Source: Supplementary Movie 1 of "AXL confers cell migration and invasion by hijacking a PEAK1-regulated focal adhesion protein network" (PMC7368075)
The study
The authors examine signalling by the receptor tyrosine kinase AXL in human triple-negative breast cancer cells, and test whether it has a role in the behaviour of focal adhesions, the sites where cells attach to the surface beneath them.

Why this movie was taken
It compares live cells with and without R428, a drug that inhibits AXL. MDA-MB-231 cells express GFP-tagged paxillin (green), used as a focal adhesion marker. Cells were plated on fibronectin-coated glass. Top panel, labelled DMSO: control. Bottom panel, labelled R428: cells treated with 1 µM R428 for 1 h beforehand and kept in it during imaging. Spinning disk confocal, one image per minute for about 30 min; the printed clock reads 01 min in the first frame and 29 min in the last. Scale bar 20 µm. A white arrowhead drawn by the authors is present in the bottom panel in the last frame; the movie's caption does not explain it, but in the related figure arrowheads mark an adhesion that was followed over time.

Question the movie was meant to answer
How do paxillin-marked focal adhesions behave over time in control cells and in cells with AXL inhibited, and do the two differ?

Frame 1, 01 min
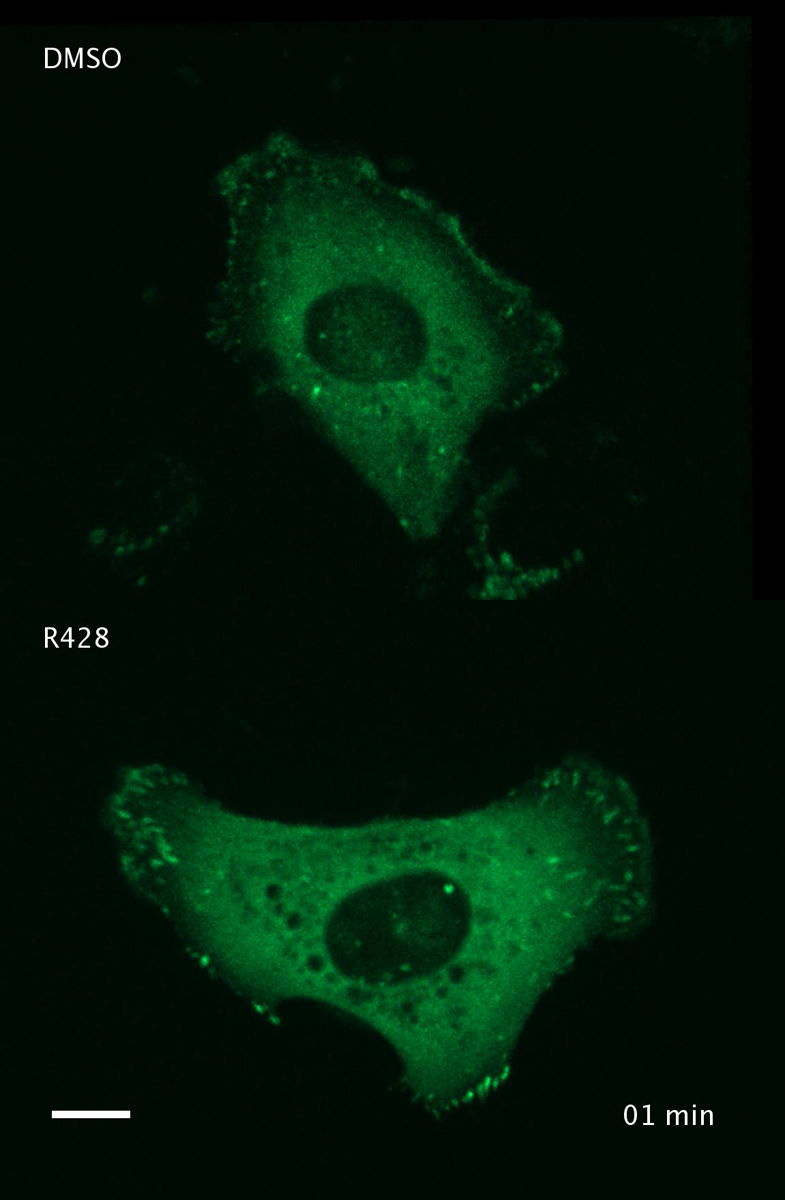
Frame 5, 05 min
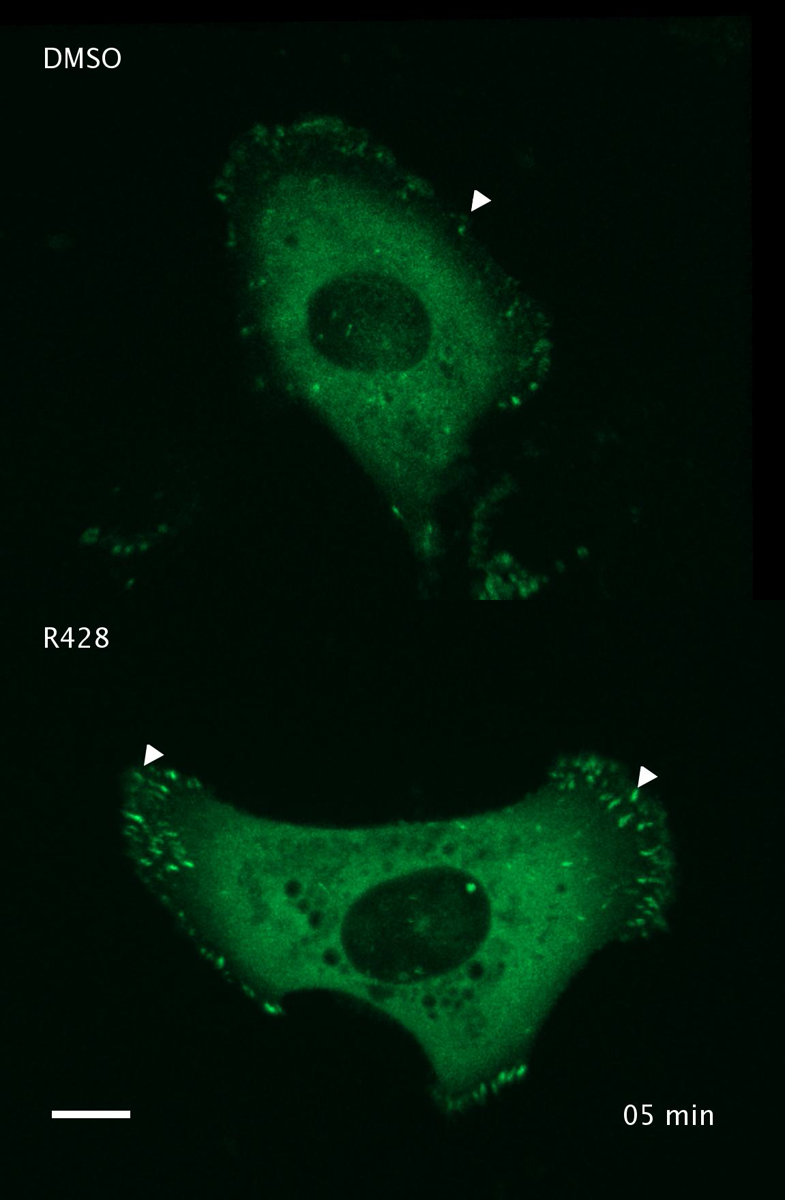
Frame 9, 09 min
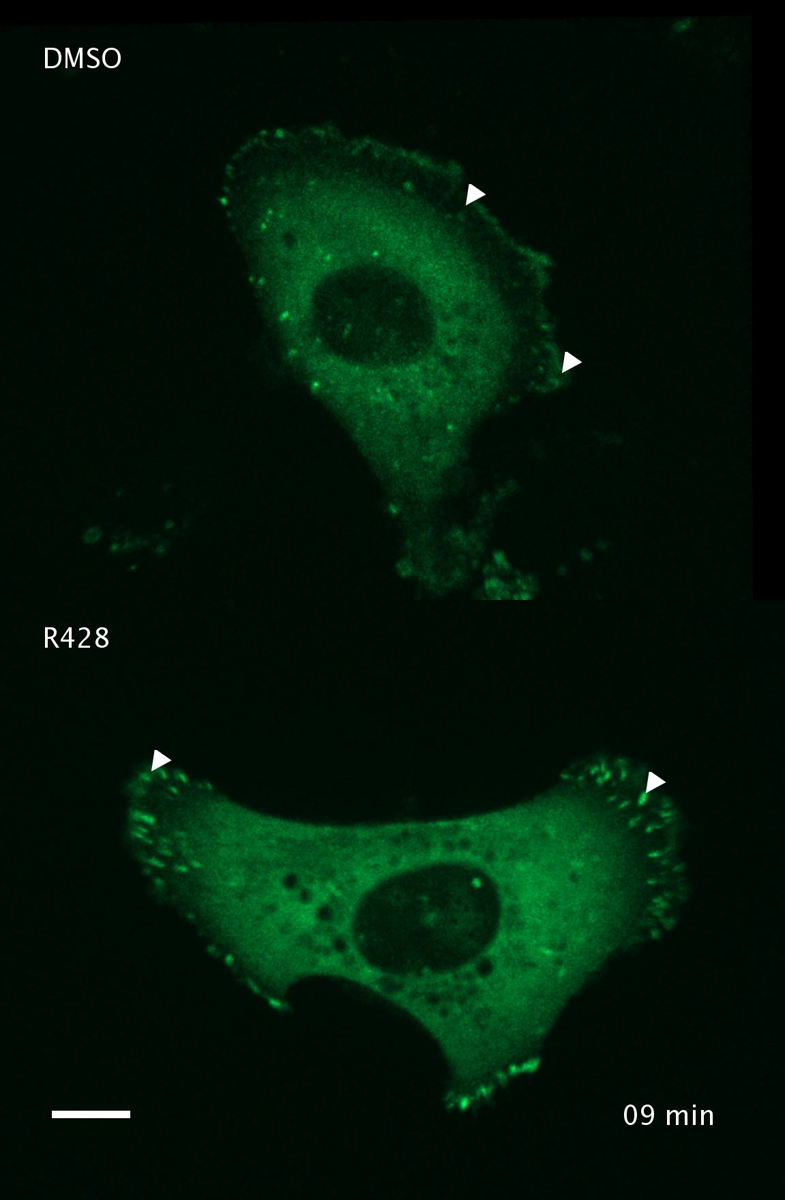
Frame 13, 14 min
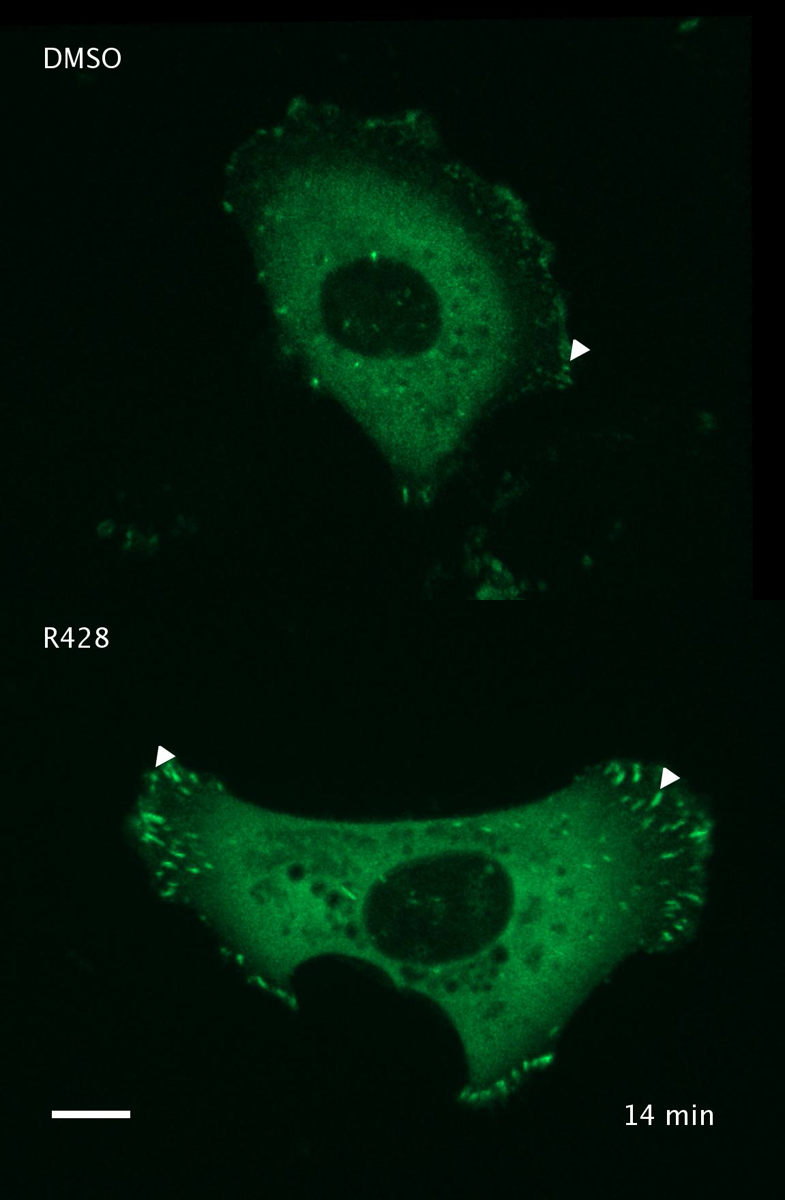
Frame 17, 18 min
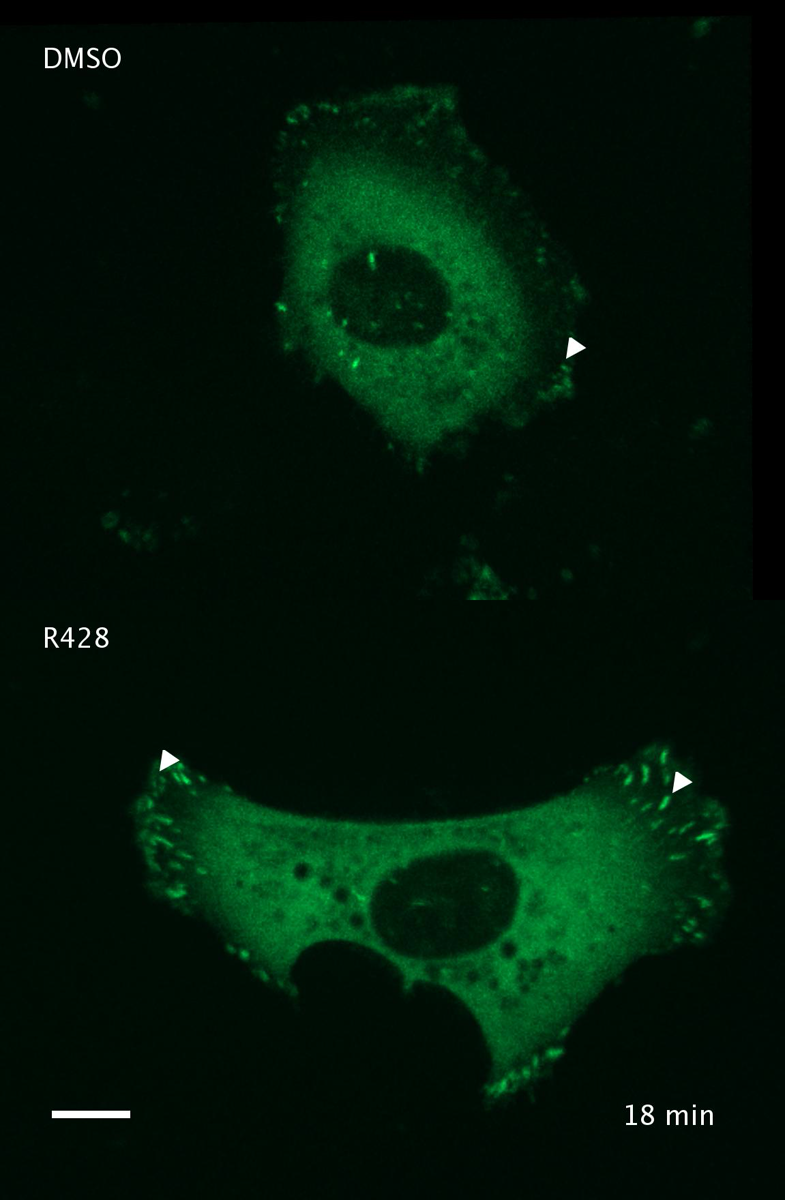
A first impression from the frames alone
The control flank may build and break its paxillin-rich rim in repeated cycles of roughly 6–7 min. Seen: a nearly continuous paxillin rim is present on the same flank at about 01, 07–09, 14–15, 21–22 and 28–29 min. Between these times it collapses or breaks into separate dots (about 05, 10–11, 17–18 and 24–26 min). By eye the spacing is fairly regular, but only about four intervals are visible. Established: lamellipodia can show cycles of protrusion and retraction, and nascent adhesions often form and dissolve with them. Inference: this cycle could set how long control adhesions last, since the front adhesion was marked for about 7 min, about one cycle. The R428 cell shows no equally clear rim cycle. R428 might therefore lengthen adhesion life partly by quieting edge dynamics, without acting directly on the disassembly machinery.

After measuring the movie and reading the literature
Untreated cell edge brightens every seven minutes
In the one untreated breast cancer cell shown, one side pushed out in bursts about seven minutes apart and a bright line of the adhesion protein paxillin formed along its rim at the end of each burst; whether this rhythm sets how long attachment sites last, or depends on the drug target, could not be settled.

Limits first. This is one flank of one control cell for 28 minutes. No second DMSO cell, volume marker or actin marker exists for this condition, so replication, rim composition and cause cannot be tested here.

A migrating cell commonly pushes out a thin sheet, pauses, and pushes again, laying down small adhesions as it slows. The first reader saw such a rhythm, and measurement agrees. After masking the authors' arrowheads, rim paxillin peaks at clock 1 (record start), 8, 15, 22 and 27-28 min and dips at 4, 11, 18 and 24. A 6.75-min sinusoid explains 82% of the detrended variation (p 0.0001 against autocorrelated noise) and both halves agree. It survives a nucleus-centred frame and appears in the half-flank without arrows. Perinuclear sharpness and debris do not share it. Edge speed has the same period and leads brightness by about a minute. Against this, rim minus the zone just inside is only borderline (p 0.052), and the edge-speed rhythm is unreliable at higher thresholds.

Among twelve blind sectors of this cell, two are periodic in both signals; over 96 sectors in eight cells, seven pass on brightness where about five would by chance. Weaker signs spill into neighbouring sectors. None of the six cells in Movies 2 and 3 shows the joint 6-7 min rhythm, nor do 13 R428 lobe sectors, where a control-sized rhythm would usually be detected but a smaller one often missed, and two sectors hint at 7.5 min without passing. Since cells without R428 also lack it, the drug cannot be held responsible.

That the cycle sets adhesion lifetime gains no clear support. Tracked dots have equal median lives in the flank and in the rest of the control front (4 min, or 6 for longer tracks), longer in R428 (6-7, or 8 and 13), and a quarter to a third of flank tracks outlast a cycle. But the comparison edge is not free of the rhythm, and some birth and death phases are borderline (p 0.04-0.09), vanishing for longer tracks. A link is neither shown nor excluded.

The paper plots lifetimes and disassembly; no rim cycle was found in passages and figures read. Its Fig. 3f shows this cell, frames 14-19, beside the flank, for five minutes. Supplementary Fig. 3 was unavailable. Protrusion-retraction cycles are known in MDA-MB-231 and coupled to adhesions in fibroblasts. What remains new is a slow paxillin-rim example in one cell.

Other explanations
(1) Edge thickening or ruffling filled by cytosolic GFP-paxillin, rather than adhesion assembly: about 50% for a substantial share. For: the rim is continuous and peaks as protrusion ends. Against: it breaks into discrete puncta. No volume marker; untested.
(2) Chance regularity of irregular protrusions: about 15%. For: eye-selected sector, few intervals, 96 blind sectors give 7 brightness passes against about 5 expected. Against: p 0.0001-0.0004, equal period in both halves, both signals agree.
(3) Focus, display or arrow artefact: under 3%; perinuclear and debris controls flat, arrow-free half-flank periodic.
(4) R428 suppresses the cycle: cannot tell, 1 cell per arm. 0 of 13 R428 lobe sectors have a 7-min rhythm that passes; injected rhythms of control size found in 86% (brightness 9) or 97% (velocity 1.6), smaller ones often missed (53% at 6, 28% at 0.8). Sub-threshold hints in R428: left-lobe velocity 7.5 min at 200 and 220 deg, R2 0.39 and 0.38, p 0.11 and 0.13; 160-185 deg velocity autocorrelation at 8 min p 0.045. Six non-R428 cells also lack the rhythm, so absence is not specific to the drug.
(5) Cycle sets adhesion lifetime: about 15%; evidence mixed as above.

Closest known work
Nearest: PMC7380942 (opened): MDA-MB-231 cells; Rho/Rac oscillations drive protrusion-retraction cycles at the leading edge, RhoA bursts about once a minute, whole-cell movement cycle about 45 min. Same cell line and idea. Left as new: the paxillin rim and the 6-7 min interval, in one cell. PMC4167701 (opened): fibroblast lamellipodia on fibronectin glass cycle (38 s out, 28 s back), beta3-integrin adhesions mature when the edge pauses; same coupling, much faster, other cells. Giannone 2004 (periodic lamellipodial contractions) seen only as a citation. PMC8942371 (opened): HT1080 protrusion-retraction cycles with Rac1/RhoA timing. PMC6635457 (opened): Cos7 protrusion-retraction cycles, RSK and myosin. PMC5034239 (opened): MDA-231, liprin/ERC1, adhesion disassembly promotes protrusion. PMC7016818 (opened): R428 displaces AXL and F-actin from the leading edge, no cycles. PMC6220176, PMC3914813: abstracts only.

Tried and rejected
Lab-frame artefact of cell movement: repeated in nuclear frame, rhythm kept. Threshold coupling of edge position to rim brightness: sweep 14-26, rhythm kept at 14-20, not reliably at 23-26, so only partly rejected. Focus or global flicker: rejected. Arrow masking: rejected, 20-40 deg has no arrows. First R428 polar kymograph was poor for a concave cell; redone with lobe-centred origins. First puncta tracking broke tracks at the missing clock-12 frame; relinked by frame index, a check lifetimes discarded. Lateral travelling wave: neighbouring sectors lag about 0.5-2 min, too weak and coarse to claim. General speed-to-brightness coupling in other cells: near zero.

